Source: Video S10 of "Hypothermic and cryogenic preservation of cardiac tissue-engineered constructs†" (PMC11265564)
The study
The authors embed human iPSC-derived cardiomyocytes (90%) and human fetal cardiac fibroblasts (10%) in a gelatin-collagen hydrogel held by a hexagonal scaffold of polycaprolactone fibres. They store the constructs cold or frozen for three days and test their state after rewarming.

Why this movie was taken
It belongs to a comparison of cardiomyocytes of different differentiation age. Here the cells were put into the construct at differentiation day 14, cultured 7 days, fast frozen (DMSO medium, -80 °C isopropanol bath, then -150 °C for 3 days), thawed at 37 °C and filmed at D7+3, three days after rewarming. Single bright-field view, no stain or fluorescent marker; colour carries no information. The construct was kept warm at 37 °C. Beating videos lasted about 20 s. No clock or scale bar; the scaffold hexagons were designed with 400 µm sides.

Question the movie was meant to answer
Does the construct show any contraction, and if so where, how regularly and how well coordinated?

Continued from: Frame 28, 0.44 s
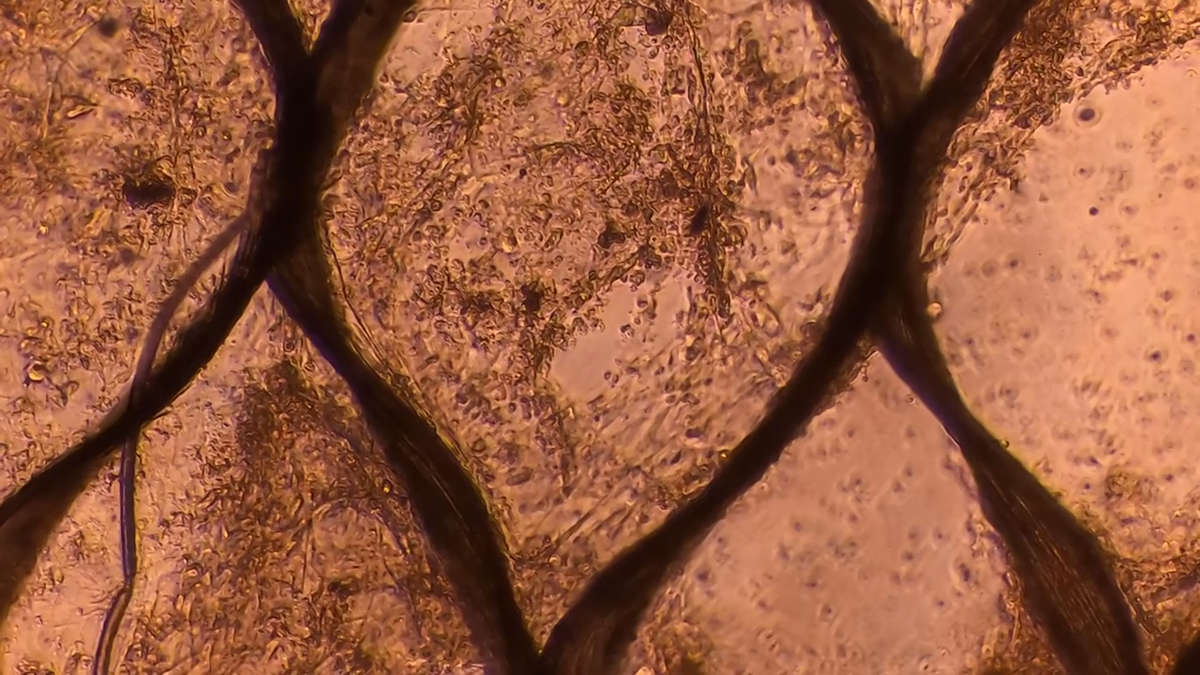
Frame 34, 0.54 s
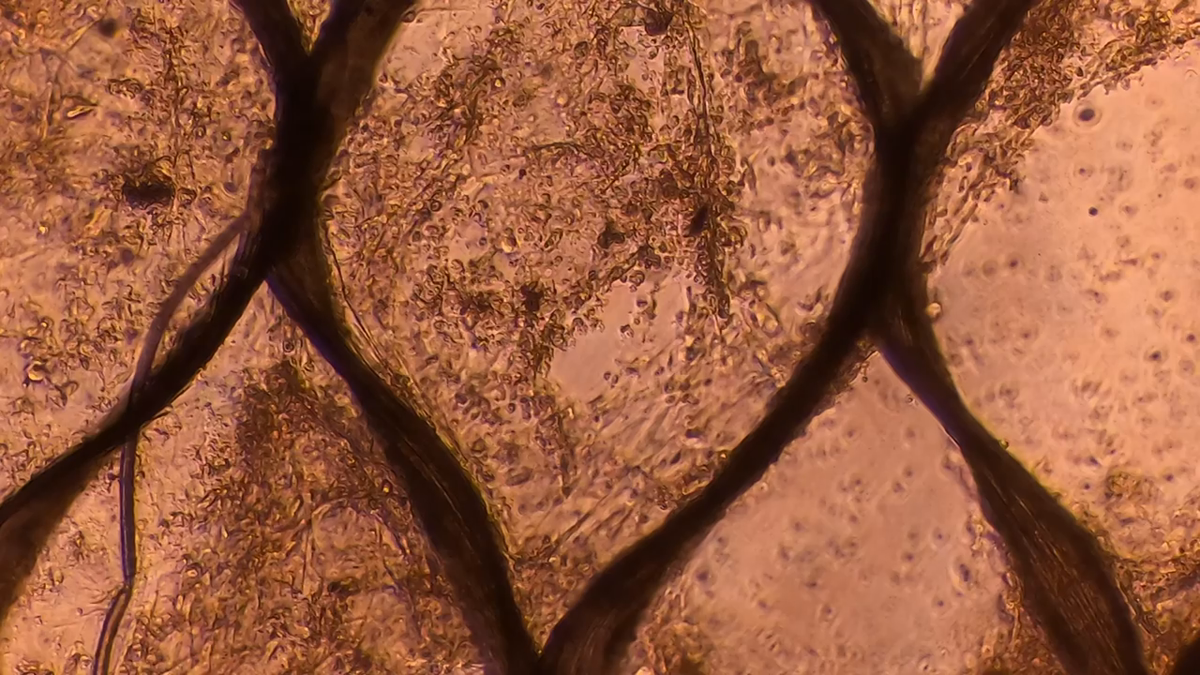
The myocytes still show no shortening between 0.44 and 0.54 s. Around the strut junction, the column of crowded cells in the central compartment, the elongated cells lining the strut and the rounded cell on its edge keep their spacing, and the gel on the far side is not pulled. Small differences are mainly in image sharpness and brightness.

After half a second, this stillness begins to separate two kinds of possible survival. If many myocytes had recovered but lost electrical coupling during freezing, each would probably pace itself at its own time, so some small patch should be twitching at almost any moment. None is seen, which weighs modestly against widespread uncoordinated beating strong enough to move neighbours. A well-coupled tissue would instead rest all together between beats, so it could still look like this. Weak twitches, electrical silence and cell death after thawing also remain possible.

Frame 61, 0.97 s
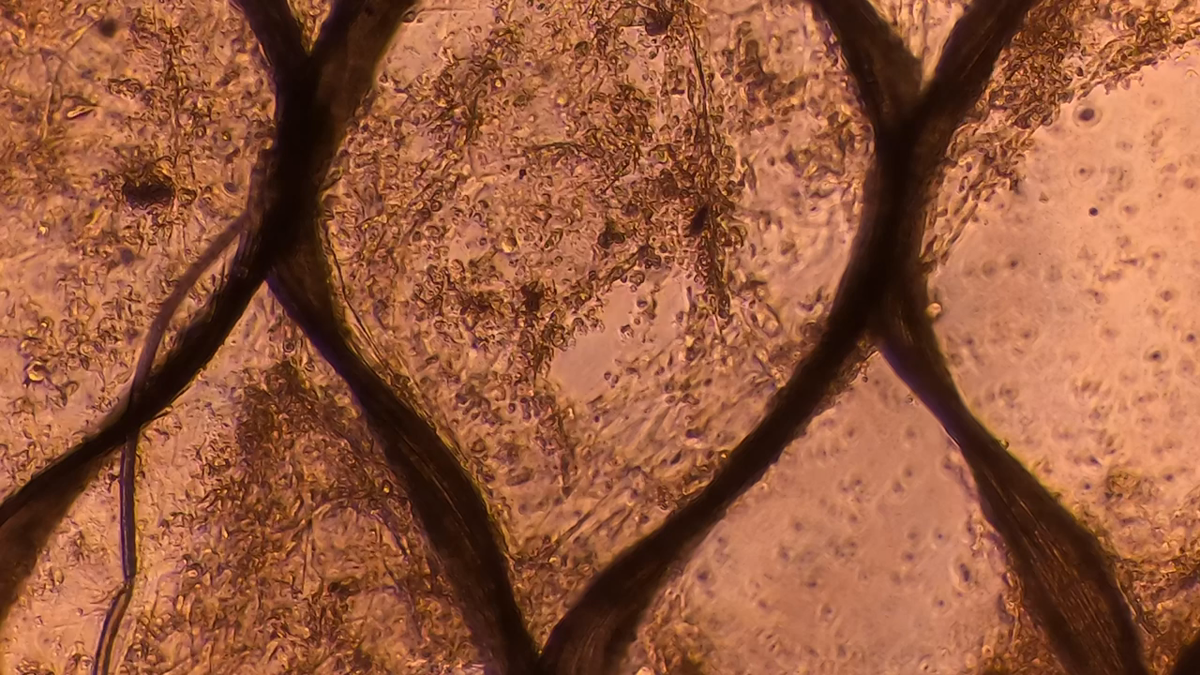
A small group of myocytes begins to contract at the end of this interval, so at least some heart muscle here is excitable. From about 0.9 to 0.97 s, cells clinging to the upper part of the strut between the central and left compartments start to be drawn toward that strut, while the rest of the tissue stays put. The movement is too small to notice by eye, but it is local, unlike the shaking of the whole construct in the first half second. Cells pulled toward a strut are what anchored myocytes should produce, because the stiff fibre holds one end while sarcomeres shorten.

Elsewhere the tissue is quiet. The rim of the cell-free gap in the central compartment, the few rounded cells inside it and the dense column beside it keep their spacing. If excitation were spreading freely through gap junctions, the neighbouring network should be joining within a fraction of a second. Passive tugging could look similar for a single movement, so a repeat is needed to confirm a beat.

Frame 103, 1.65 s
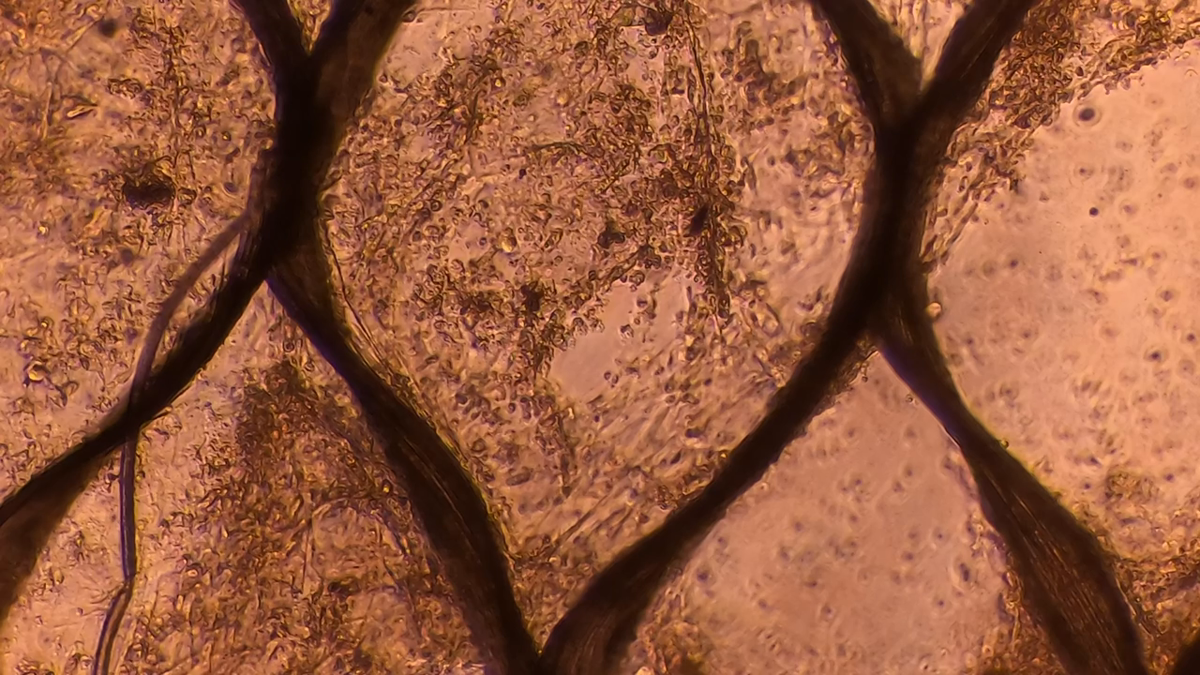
The strut-side myocytes complete the rise of their contraction and begin to relax. They reach their greatest displacement, about half a micrometre if the hexagons have their designed size, at roughly 1.1 to 1.3 s and then drift back slowly. Calcium release and sarcomere shortening are fast, whereas relaxation waits for calcium to be cleared, so a quick rise with a slow return fits a cardiac twitch; the unusually slow return could mean sluggish calcium reuptake or a stiff load.

A second small group of myocytes, at the outer edge of the upper left compartment, starts its own contraction at about 1.4 s and is still shortening at 1.65 s. It begins while the first group is relaxing, and the tissue between them does not move, so one shared wave of excitation is unlikely. The dense patch below the strut junction, the loose thin fibre and the rim of the central gap remain quiet. Living, contracting islands therefore sit within tissue that shows no beat of its own, whether because it is dead, silent or poor in myocytes.

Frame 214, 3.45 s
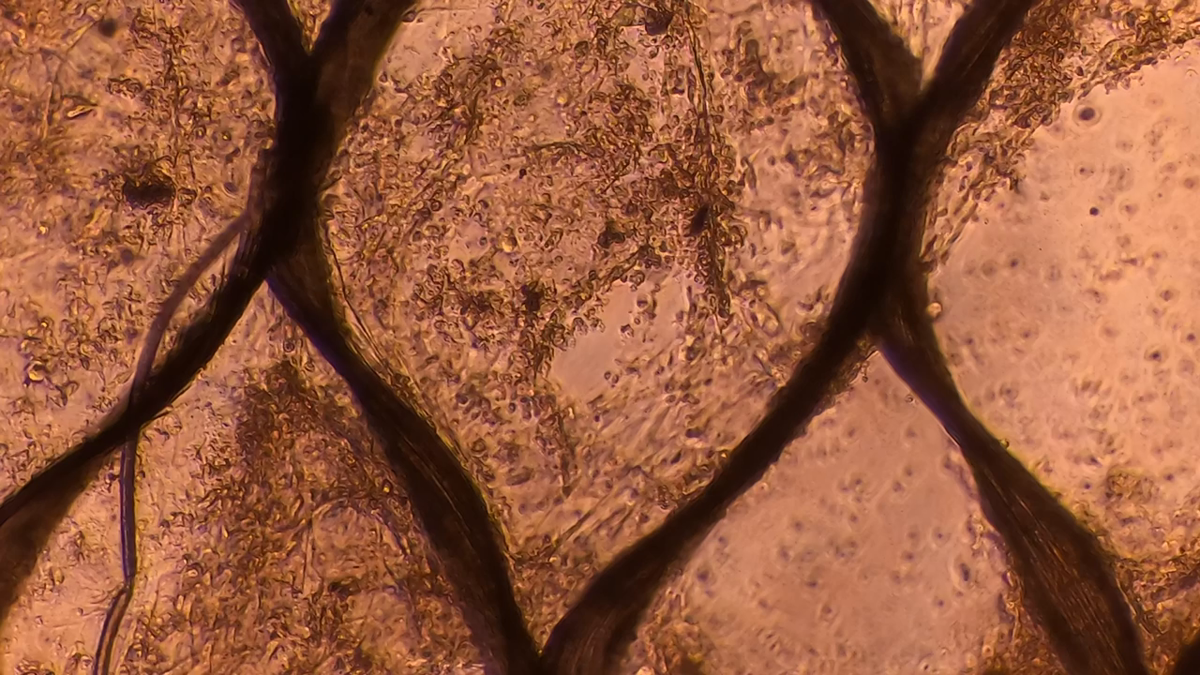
A third group of myocytes beats in the dense central network beside the cell-free gap, between about 2.3 and 3.4 s. Cells above the level of the gap move down toward it by about half a micrometre, while those below move the opposite way, so the patch draws together by well under 1% over roughly 100 to 200 µm. It is held for about 0.6 s and then relaxes. This convergence is what local sarcomere shortening produces, and towing from outside would not.

The other two groups keep different time. The left-edge group relaxes by about 2.1 s and starts again near 3.3 s; the strut-side group is relaxed by about 2.3 s and starts again at 3.45 s. Three pacemakers with no shared moment suggest that excitation does not cross the tissue between them. In other work, isolated stem-cell-derived cardiomyocytes also beat at widely differing intervals, on average about 1.6 s (PMC8178324). Lost gap junctions, dead cells or bare gel could each be the barrier here.

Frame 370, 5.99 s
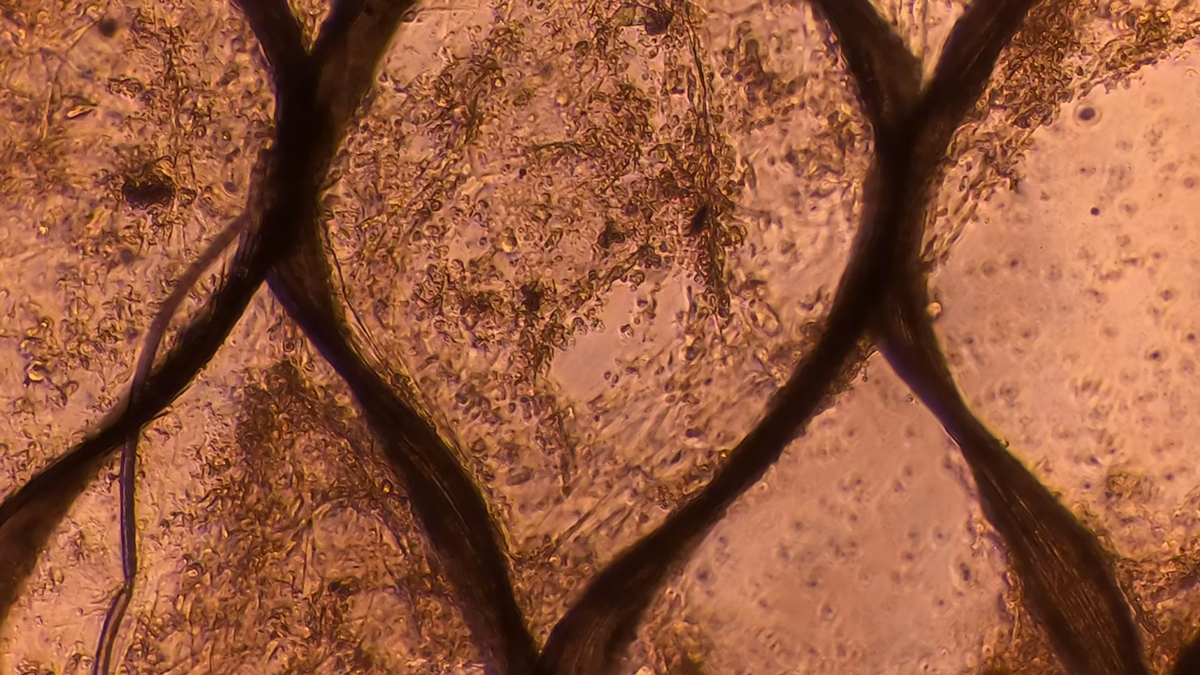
All three groups of myocytes beat again. The strut-side group relaxes from its 3.45 s beat by about 4.8 s and starts another at 5.93 s, so its interval is again about 2.5 s. The left-edge group relaxes by 4.0 s and beats near 5.2 s. The gap-side patch, which includes the dark clumps above the cell-free gap, contracts at about 5.15 s and relaxes by 5.9 s, 2.8 s after its previous beat.

Repetition with the same direction and shape makes these true beats and leaves no room for chance shifts. The gap-side and left-edge groups happen to start together this time but did not on their previous beats, so a common trigger is unlikely. Between beats each patch returns to its resting shape, so these cells are not locked in contracture, although the quiet tissue around them could be. The many rounded cells elsewhere in the network would fit injury, death or poor spreading before freezing, which bright field cannot separate.

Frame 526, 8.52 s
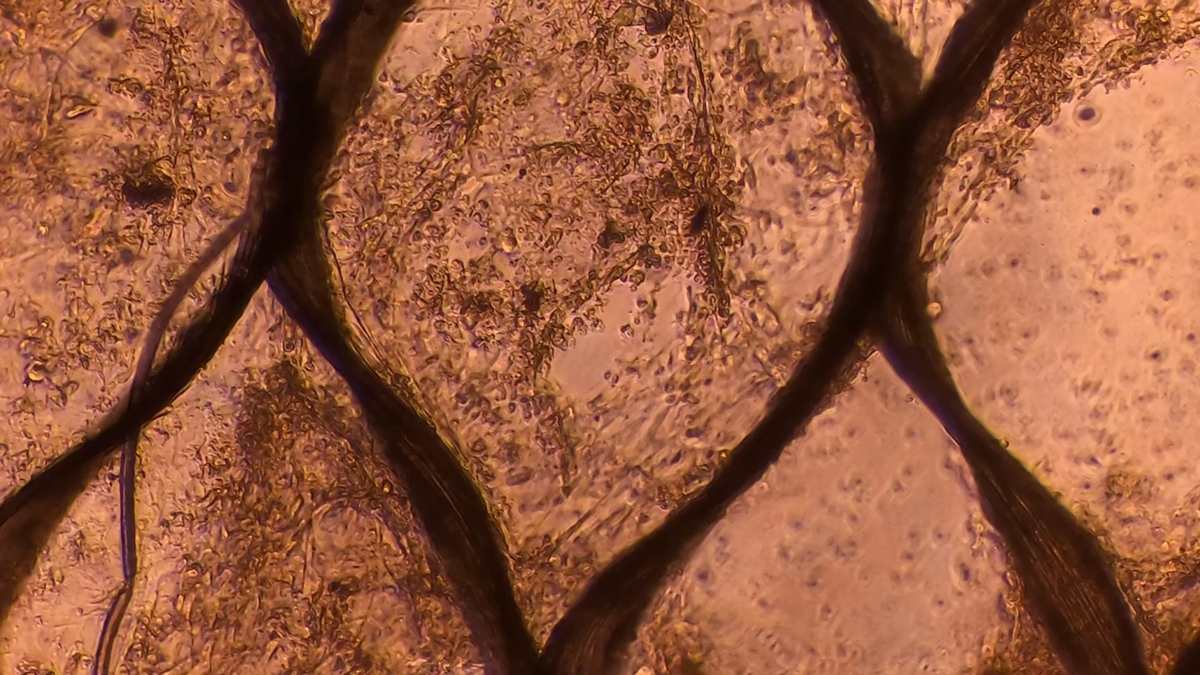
The gap-side myocytes rest from 5.99 to about 8.5 s, so their pause has lengthened, and they begin their next contraction only as the interval closes. The left-edge group beats once at about 7.0 s, and the strut-side group, which is contracted at the start, relaxes by about 7.2 s and starts again at 8.46 s. The strut-side rhythm is the steadiest, near 25 per minute, while the gap-side patch is slower and less even.

Below the cell-free gap, long thin cells lie side by side, roughly parallel to the nearby strut. If they were beating myocytes, their shared alignment would add their shortening along one direction, yet the strands show no rhythm. They may be fibroblasts, which pull too slowly to show in seconds, and their preserved shape does not prove they are alive, since the gel can hold dead cells in place. Beating islands beside such strands suggest that survival or function varies over about 100 µm.

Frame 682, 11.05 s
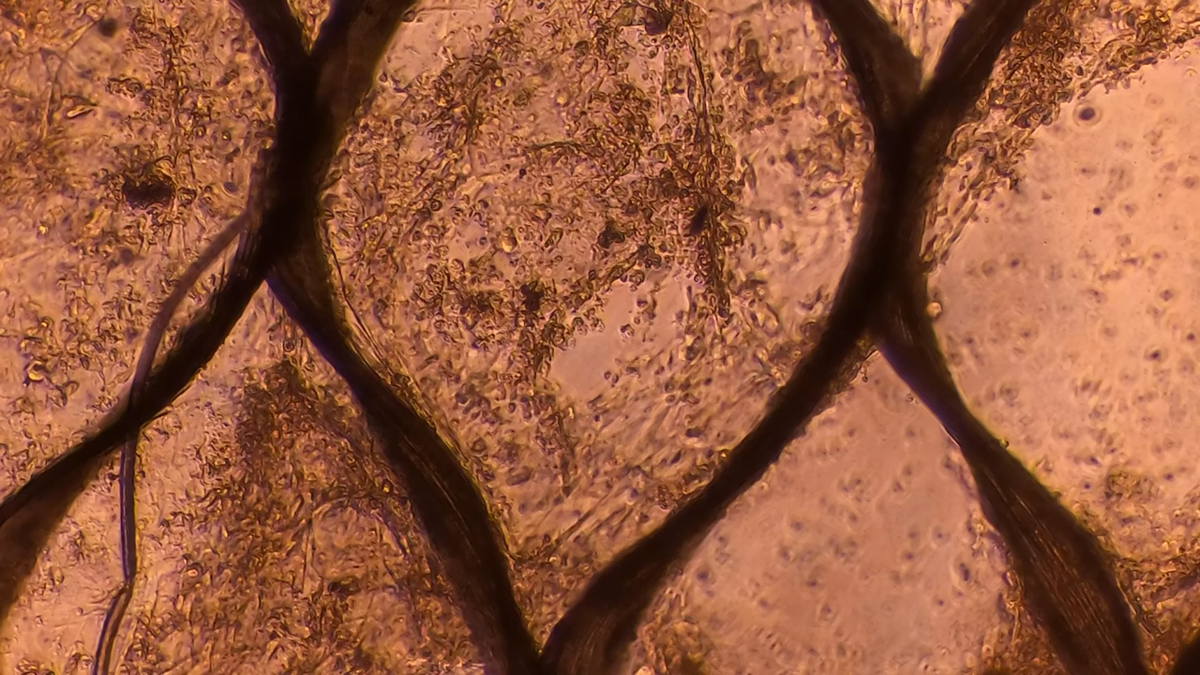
The gap-side myocytes contract from about 8.5 to 9.4 s, 3.4 s after their previous beat. Just as before, the dark clumps and their neighbours are drawn toward the level of the gap and then recoil, while the far side of the gap stays still. The left-edge group beats at about 9.3 s, after a longer rest than its earlier ones, and the strut-side group relaxes by about 9.7 s and beats again at 10.65 s.

The strut-side and gap-side groups start almost together near 8.5 s, but on the next strut-side beat, at 10.65 s, the gap-side patch is at rest. If gap junctions linked them, the slower patch should have been driven by the faster one; its failure to follow indicates that excitation is blocked between them, though they lie in one continuous-looking network. The few rounded cells inside the gap hold their places without drifting, so gel probably fills it and can carry passive pull, which spreads force but not excitation.

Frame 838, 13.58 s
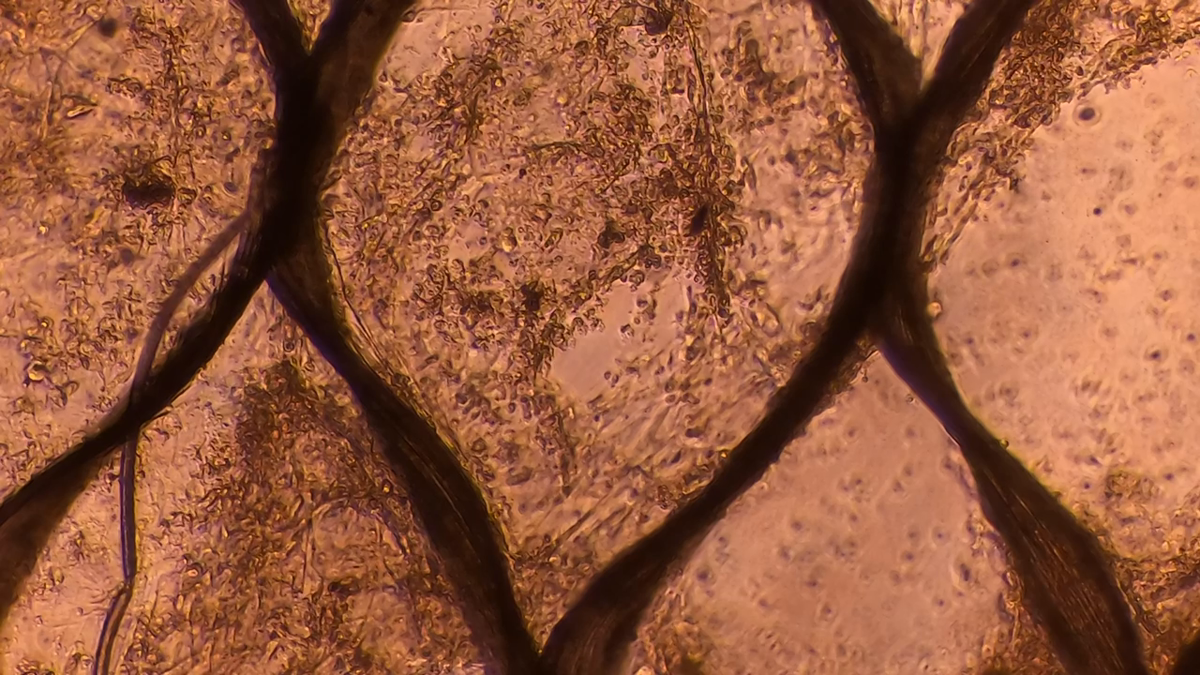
All three groups of myocytes beat in turn. The left-edge group contracts at about 11.2 s, the gap-side patch from 12.3 to 13.3 s, and the strut-side group at 12.93 s, while the gap-side patch is still shortened. The gap-side pause has grown to 3.8 s, so its pacemaker is slowing, whereas the strut-side interval has shortened slightly to about 2.3 s. Opposite trends fit separate pacemakers better than one source whose signal is merely delayed.

Beside the right-hand strut junction, the dense column, the flap of elongated cells and the rounded cell on the strut show no comparable beat. Anchorage does not seem to be the reason for their silence, because the group clinging to the opposite strut moves despite it. Out-of-focus material drifts past here in a straight line across gel and fibre alike, so it is floating in the medium and is no sign of tissue motion. Death, silence or scarcity of myocytes around the junction all remain possible.

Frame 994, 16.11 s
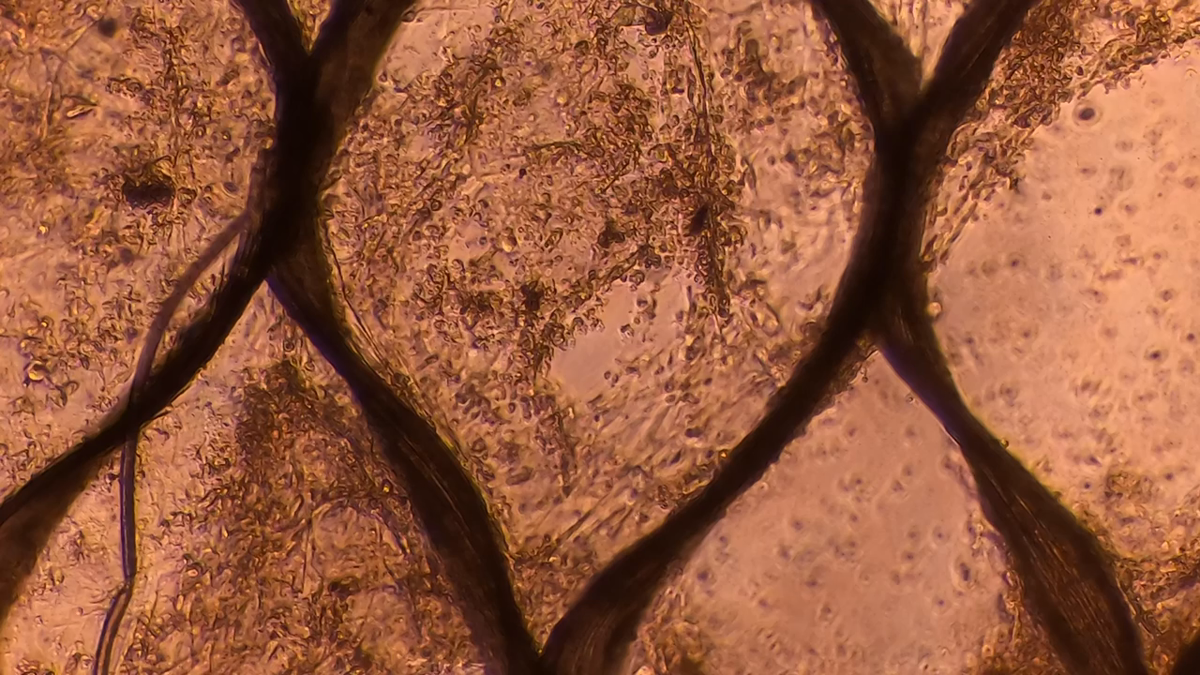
The left-edge myocytes beat twice, at about 13.95 and 15.85 s, and the strut-side group beats at 15.3 s, while the gap-side patch stays at rest. The left-edge rhythm is irregular: most of its intervals are near 1.9 s, but the one ending at 13.95 s lasted 2.7 s. A skipped or delayed firing would do this, for example if slow calcium release or leaky membranes made each approach to threshold uncertain.

The gap-side patch now has its longest pause yet, although the strut-side group fires nearby, which again argues against electrical coupling between them. In other cultures, isolated stem-cell-derived cardiomyocytes can beat alone (PMC8178324), so a small uncoupled island is enough to explain each site. Beside the right-hand junction, the flap of elongated cells shows no clear beat. Floating out-of-focus material crosses the sparse gel, so small brightness changes there report medium flow and say nothing about muscle.

